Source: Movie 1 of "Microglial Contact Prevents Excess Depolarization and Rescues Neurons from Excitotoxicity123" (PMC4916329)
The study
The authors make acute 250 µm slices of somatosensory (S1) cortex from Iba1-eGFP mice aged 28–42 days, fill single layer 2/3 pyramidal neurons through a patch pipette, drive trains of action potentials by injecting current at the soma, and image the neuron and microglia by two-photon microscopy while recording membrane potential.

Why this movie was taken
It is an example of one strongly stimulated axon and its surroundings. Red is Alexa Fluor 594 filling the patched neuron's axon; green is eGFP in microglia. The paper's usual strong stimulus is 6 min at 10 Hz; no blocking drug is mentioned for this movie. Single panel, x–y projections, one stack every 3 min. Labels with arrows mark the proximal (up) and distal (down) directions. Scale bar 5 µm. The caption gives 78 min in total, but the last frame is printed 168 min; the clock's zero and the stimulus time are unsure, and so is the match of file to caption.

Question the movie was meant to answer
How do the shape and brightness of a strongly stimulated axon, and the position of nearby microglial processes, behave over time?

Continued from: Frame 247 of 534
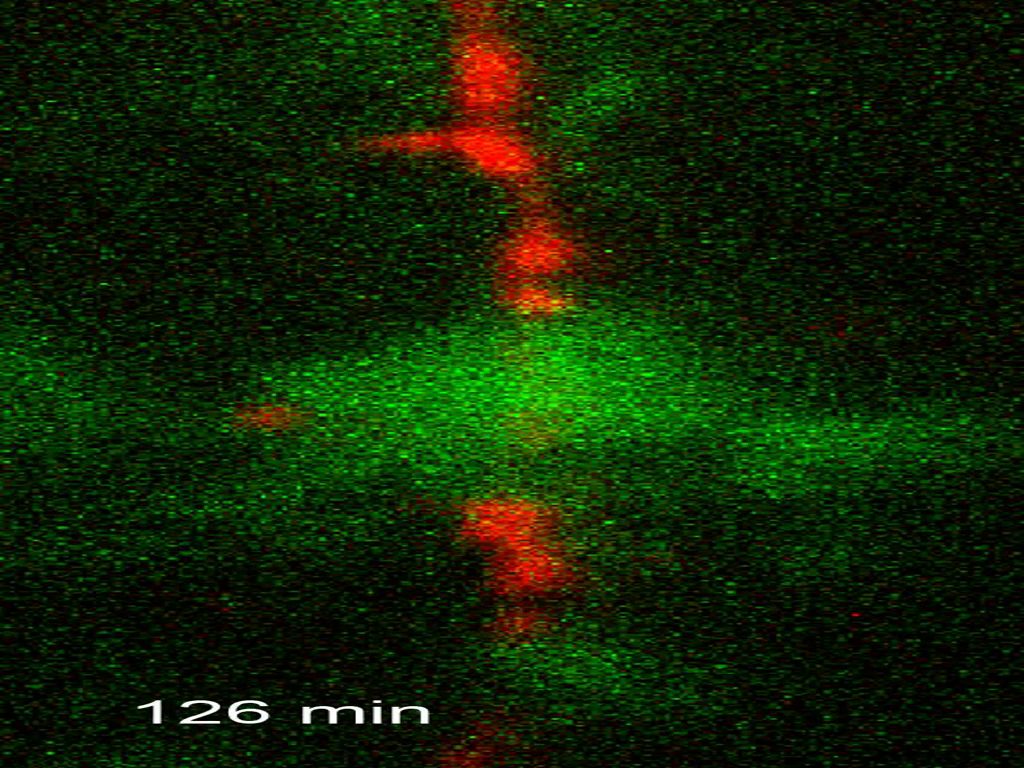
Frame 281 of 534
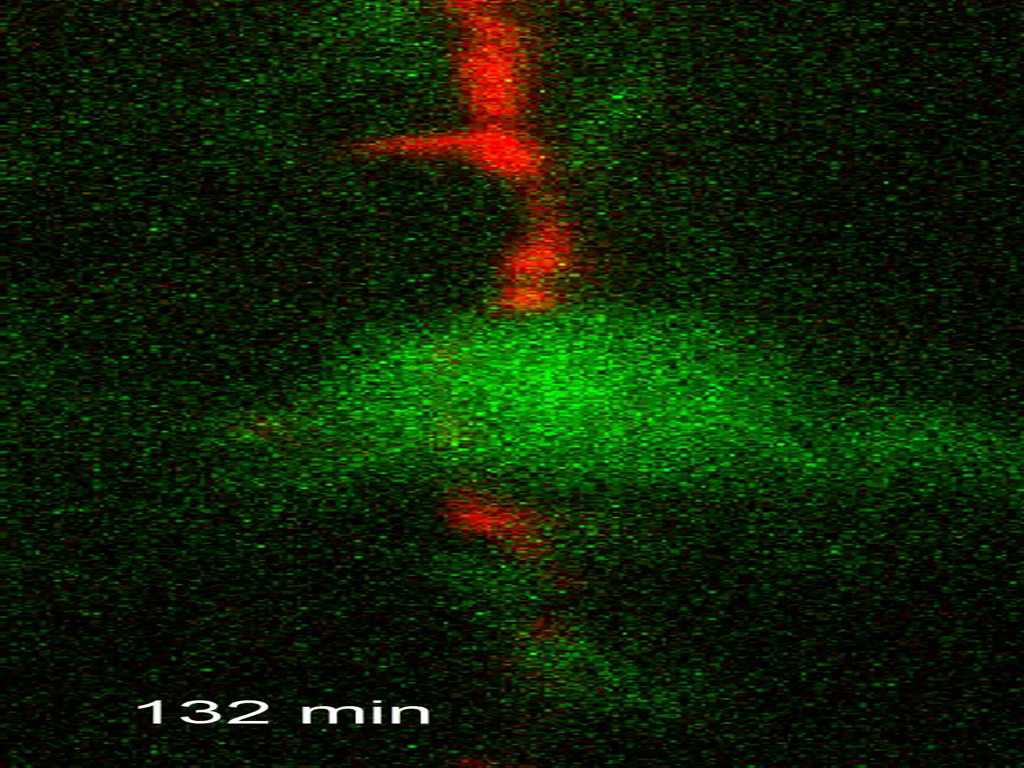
The microglia build a compact mass across the axon: over two 3-min steps the eGFP brightens and rounds, with a sharper proximal edge against the second bead, while the arm toward the collateral fragment shortens and the opposite arm remains. The mass is about 6 µm across, and close to round once the display's squeeze along the axon is allowed for. Cortical microglial somata are nearer 10 µm (PMC3294422), and in the companion movie processes form a similar 5-µm bulb on an axon within minutes. Swollen or converged processes are therefore at least as likely as a cell body, though the edge of a soma is possible.

The axon is bent beside its old line: by 132 min a faint, almost continuous dye trace runs from the second bead through the mass to the fourth, about 1 µm toward the collateral. This favours bending over severing. A single dye spot on the mass's other side at 129 min is gone at 132 min, too brief to interpret. The axon keeps its bright proximal shaft, bend and first two beads, but loses about half its dye signal beyond them; the fourth bead becomes a slanted, dimmer segment and the fifth nearly vanishes. Uniform bleaching would not spare the proximal part, so thinning, depth displacement or poorer dye supply past the mass are likelier.

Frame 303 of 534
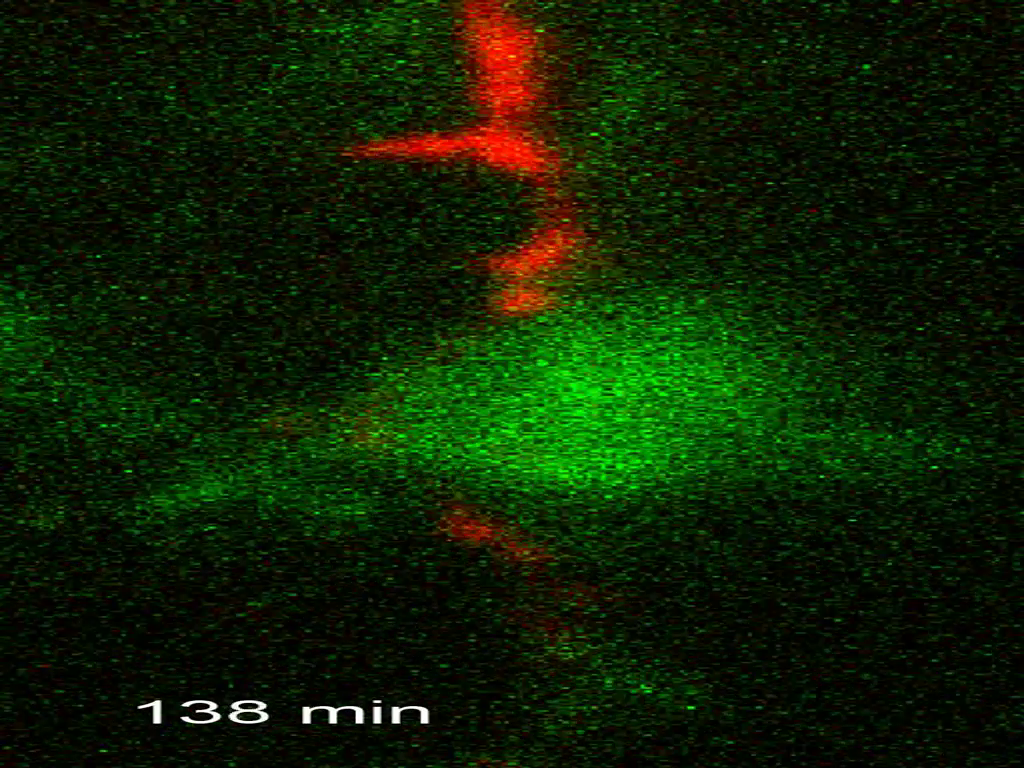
The microglial mass keeps rearranging, and the axon bows further around it. Over two 3-min steps the eGFP mass reaches its largest extent at 135 min, then withdraws from its collateral-side flank. A bulge toward the fourth bead at 135 min is gone by 138 min, when a fine, branched process is clear beyond the collateral fragment. Actin-driven remodelling of bulky processes or of a cell edge would fit, but so would some sliding through the imaged depth.

The axon's dye trace holds its place at 135 min, then moves about 1 µm further toward the collateral by 138 min, where it lies along the mass's edge. It runs as a faint, slanting line from the second bead to a spot near the collateral fragment, and dye also leads back toward the fourth bead. This spot is probably the third bead with its collateral branch point, so the axon is being displaced rather than cut; stretch or depth explains its faintness. The first two beads kink into a hook, as if squeezed lengthwise. The fourth bead stays thin and slanted, with faint dye beyond it. The proximal shaft and bend remain bright and in place, without clear further swelling.

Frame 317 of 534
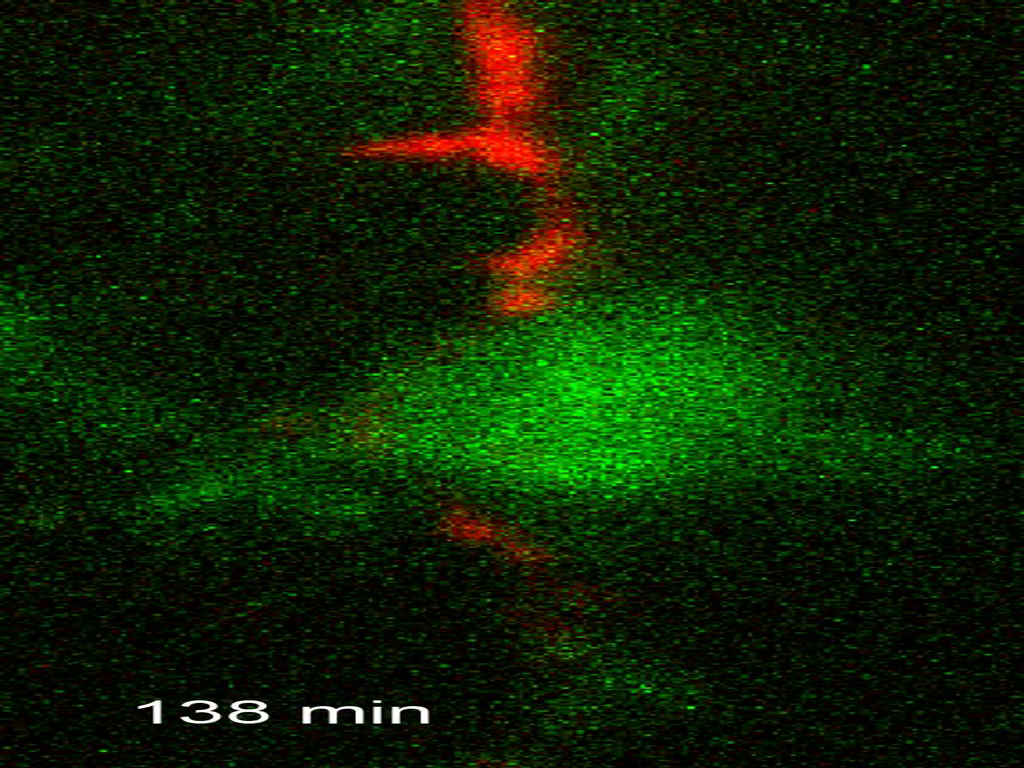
The microglia and the axon show no change here, and no biological time has passed: the clock still reads 138 min and the same image stack is being held, down to its background speckle. The microglial mass, its branched process beyond the collateral fragment, the hooked first two beads and the faint distal segments are all exactly as before. This persistence therefore does not show that the microglial mass has settled or that the axon has stabilised.

It also adds no independent support for the axon bowing around the mass. That reading rests on the faint dye path already followed from 132 to 138 min, which makes bending likelier than severing but does not settle it. If the axon is continuous, dye along that path should persist or brighten in later stacks; if it has been cut or pinched off, the distal pieces should stay isolated.

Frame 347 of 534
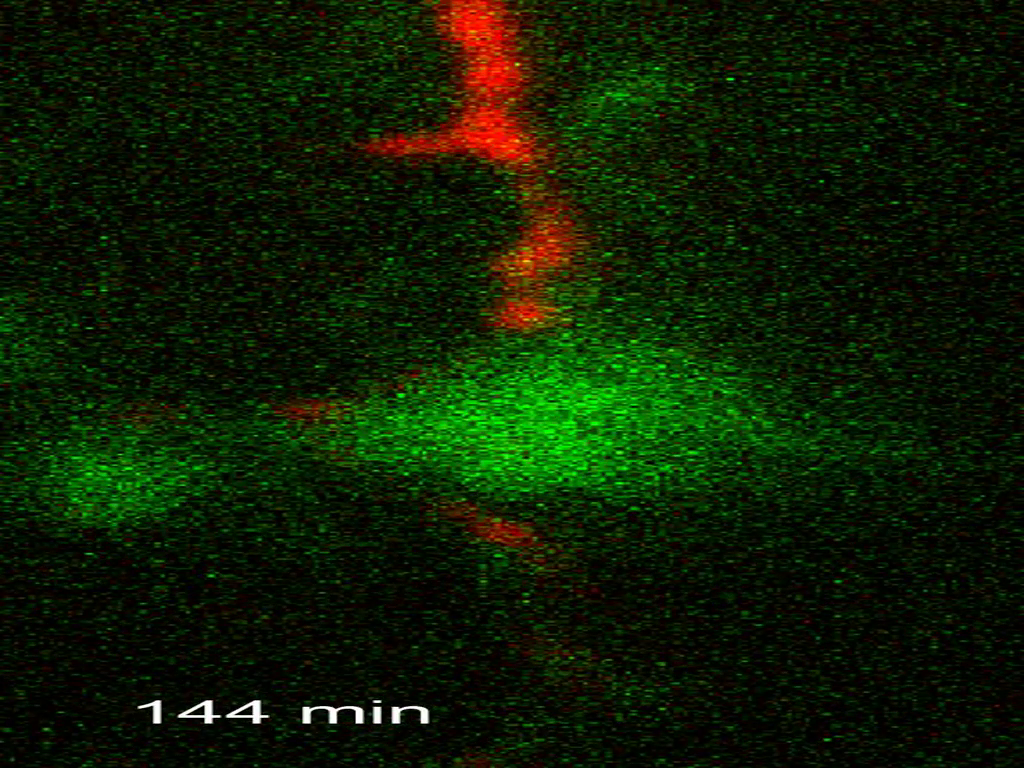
The microglial mass begins to shrink: over two 3-min steps its total eGFP falls by more than a quarter, although its core stays as bright, and the rest flattens toward the collateral side into a tapered tip. Bleaching would dim the core too, so withdrawal of process material or sinking out of the imaged depth is likelier. Beyond the collateral fragment, the branched process thickens by 141 min and becomes a compact, rounded bulb further out by 144 min. A faint wisp also sharpens beside the proximal shaft.

The axon bows furthest now: its dye spot at the mass's edge moves another 0.6 µm outward, some 2.5 µm from the original line. A thin dye path leads to it from the second bead and back to the fourth, with only small faint gaps. The prediction of a continuous axon bent around the mass is therefore well supported, although a projection cannot exclude a very narrow break. The branch point and first bead stay in place, so general drift is unlikely. The hook opens as the second bead moves distally, so that squeeze was at least partly reversible. The most distal dye fades further, while the proximal shaft stays bright.

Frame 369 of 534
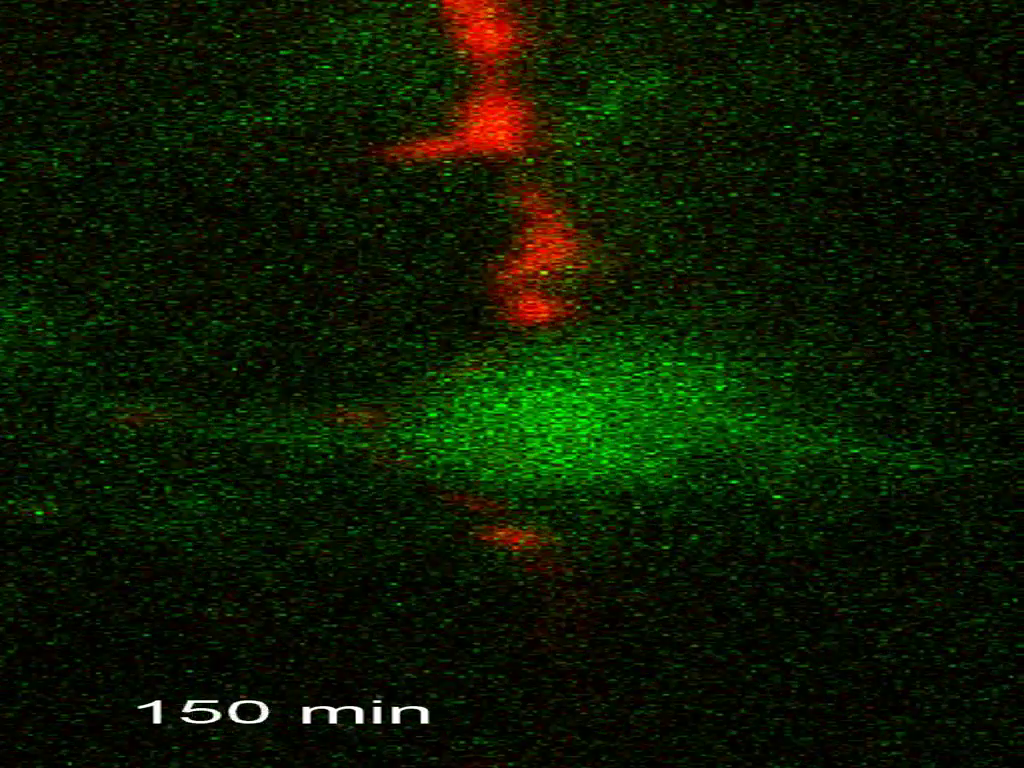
The microglial mass stays across the axon but keeps shrinking, losing nearly a third of its signal over two 3-min steps as its collateral-side tip draws in and the opposite arm becomes longer and finer. The bulb beyond the collateral fragment flattens by 147 min and has nearly dispersed by 150 min, leaving a thin process running toward the fragment. Retraction and thinning would do this, as would a depth shift, but the bulb was not a lasting contact.

The axon's dye spot moves back inward by about 0.6 µm with the retracting tip, having earlier moved outward with it. The bend thus follows the mass in both directions, which strengthens the idea that the microglia hold the axon aside. At 147 min the dye path around the mass is still almost continuous; by 150 min it has broken into separate faint spots, so the stretched axon may be thinning, beading or coming apart there. Proximally, the axon also becomes more beaded by 150 min: the shaft narrows above the bend, which rounds into a bulb, and the link below dims. Cytoplasm may be gathering into swellings, but a similar rounding at 120 min did not last.

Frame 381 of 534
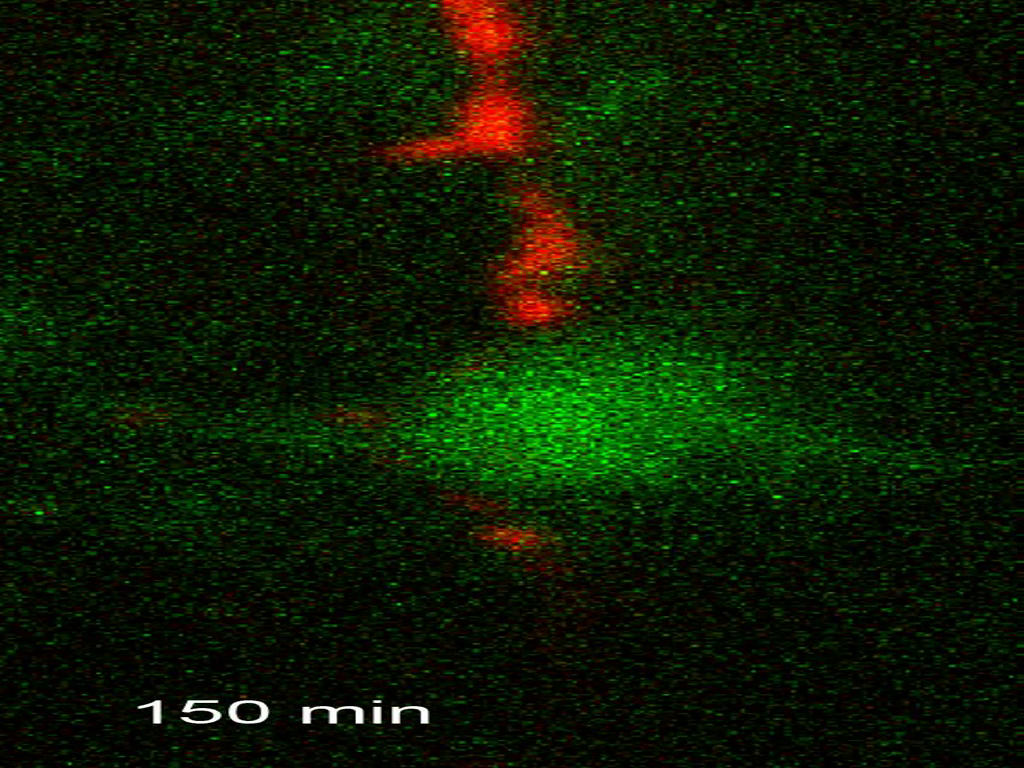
The axon and microglia show no change here, and no biological time has passed: the clock stays at 150 min and the same image stack is held, down to its speckle. The microglial mass across the axon, its long fine arm, the thin process toward the collateral fragment and the separated dye spots beyond the second bead are all as before.

The hold therefore does not show that the microglial mass has settled, and it adds no support for true beading of the axon. The rounded bend, narrowed shaft, dim link below it and broken path around the mass still rest on this one 150-min stack. If cytoplasm is really gathering into swellings, the bulb and the faint link should persist or sharpen in later stacks; if this is tilt or a depth shift, the link should return, as it did after its earlier apparent loss at the bend.

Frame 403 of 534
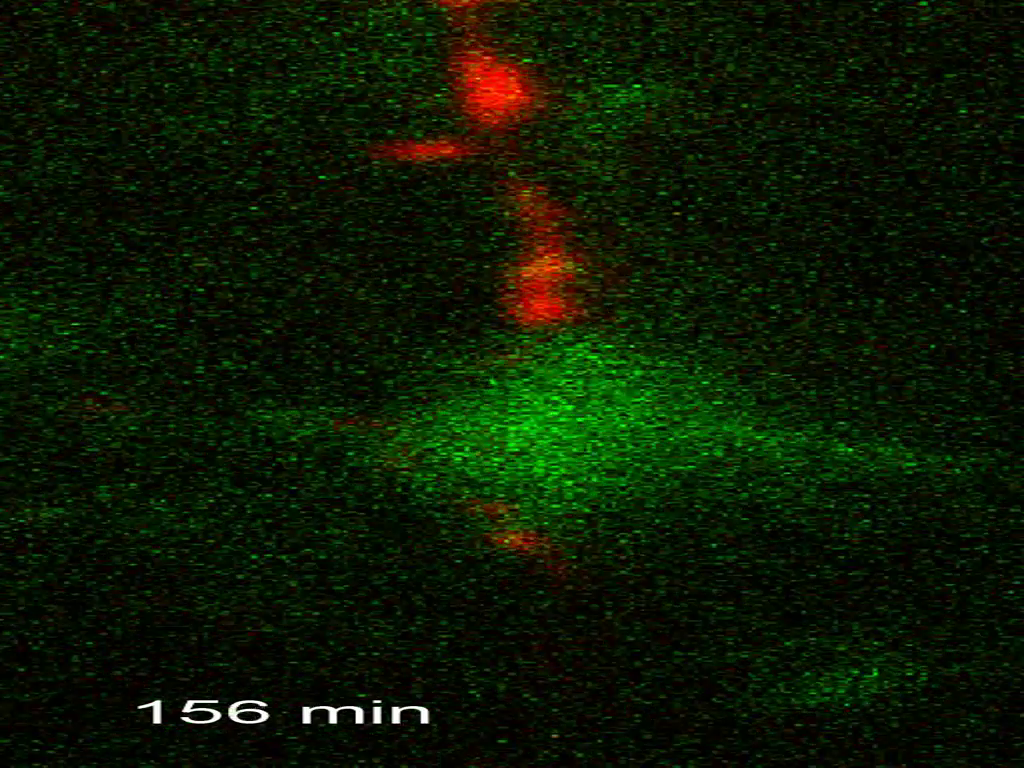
The axon is becoming more beaded, and this now looks more like a real shape change. The bulb at the bend and the faint link below it persist through 153 and 156 min, as predicted if cytoplasm were gathering into swellings. The bulb and the swelling above it shift proximally while the side projection stays put, so the projection now looks almost detached. Below, the first bead moves distally and merges with the second into one compact segment. Simple sideways drift cannot produce these opposing movements; cytoskeletal disruption with ion loading might, though tilt in depth remains possible. A faint trace still spans the gap, so fragmentation is unproven.

The microglia place a small, separate band of eGFP across the upper of these two beads at 153 min; it is fainter but still there at 156 min. The much brighter bulb shows no such signal, so this is not dye bleeding between channels but probably a thin process tip over or under the axon. The microglial mass stays across the axon, first peaking toward the second bead, then becoming more diffuse as its opposite arm sharpens. A separate eGFP patch emerges far distally, away from the axon, so it is not evidence of recruitment. The dye path around the mass stays broken into spots, and these and the collateral fragment dim.

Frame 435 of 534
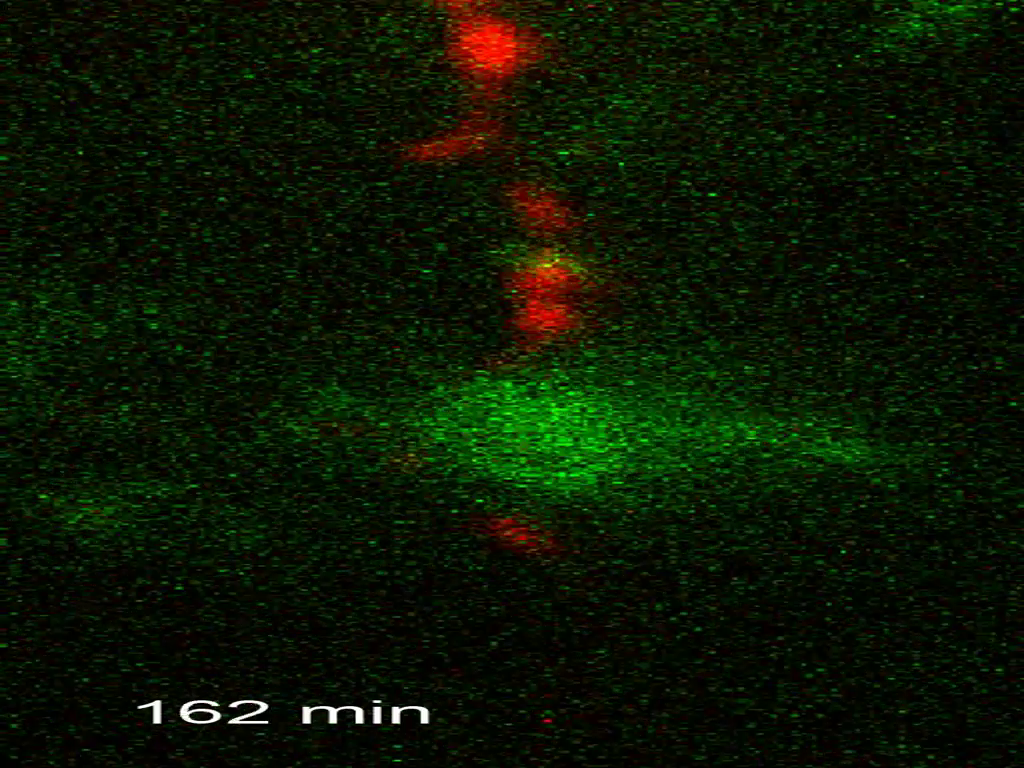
The axon becomes more beaded but stays joined at its branch point. The bulb moves proximally in two 3-min steps, further in the second, and draws out a dim neck that by 162 min connects it to the side projection. The projection was therefore not detaching, as my last note suggested: it had a faint link to the shaft. Below the branch, the dim link breaks visually from the first two beads. Stretch with cytoplasm held in swellings, perhaps through cytoskeletal disruption, could do this; tissue deformation or tilt could too, and the bulb itself has not clearly enlarged.

The microglia keep their small eGFP band at the upper bead, where it has been since 153 min. It brightens and extends to the bead's flank at 159 min, and by 162 min lies across the bead's proximal end at the new gap. This may be a process tip contacting a thinned site, but wrapping is unproven. Meanwhile the microglial mass draws its proximal edge back and becomes smaller and more compact, with its peak brightness unchanged. A faint dye tail still leaves the beads toward its collateral side, in line with the bowed course, but beyond it the axon shows only isolated spots and one short distal segment.

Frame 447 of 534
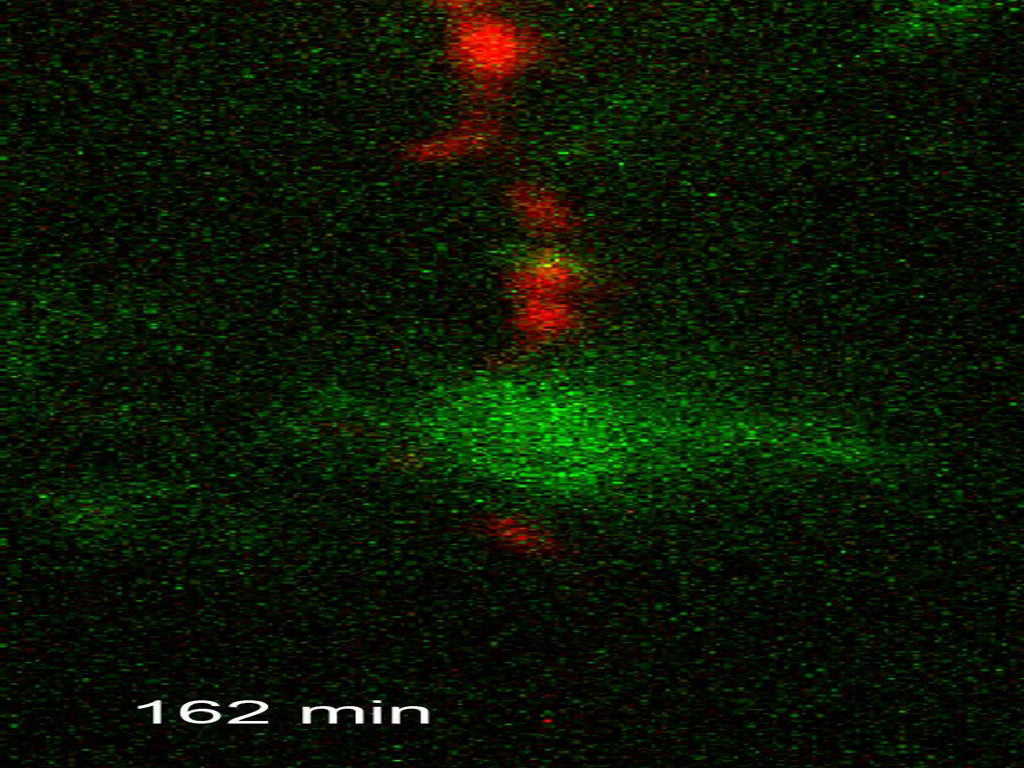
The axon and microglia show no change here, and no biological time has passed: the clock stays at 162 min and the same image stack is held, down to its speckle. The drawn-out neck between bulb and side projection, the gap above the first two beads, the eGFP streak at their proximal end and the compact microglial mass are all as before.

The hold adds nothing to how long the microglial streak has lingered: it has been at this bead in every stack from 153 to 162 min, already longer than the earlier visits along the beads. A projection still cannot separate contact from a process passing above or below. If a process tip is really attached, its eGFP should follow the bead as the axon shifts; a surveying tip should slide along it or leave. Likewise, a return of dye in the gap would favour a stretched or tilted link, whereas lasting separation would make fragmentation more plausible.

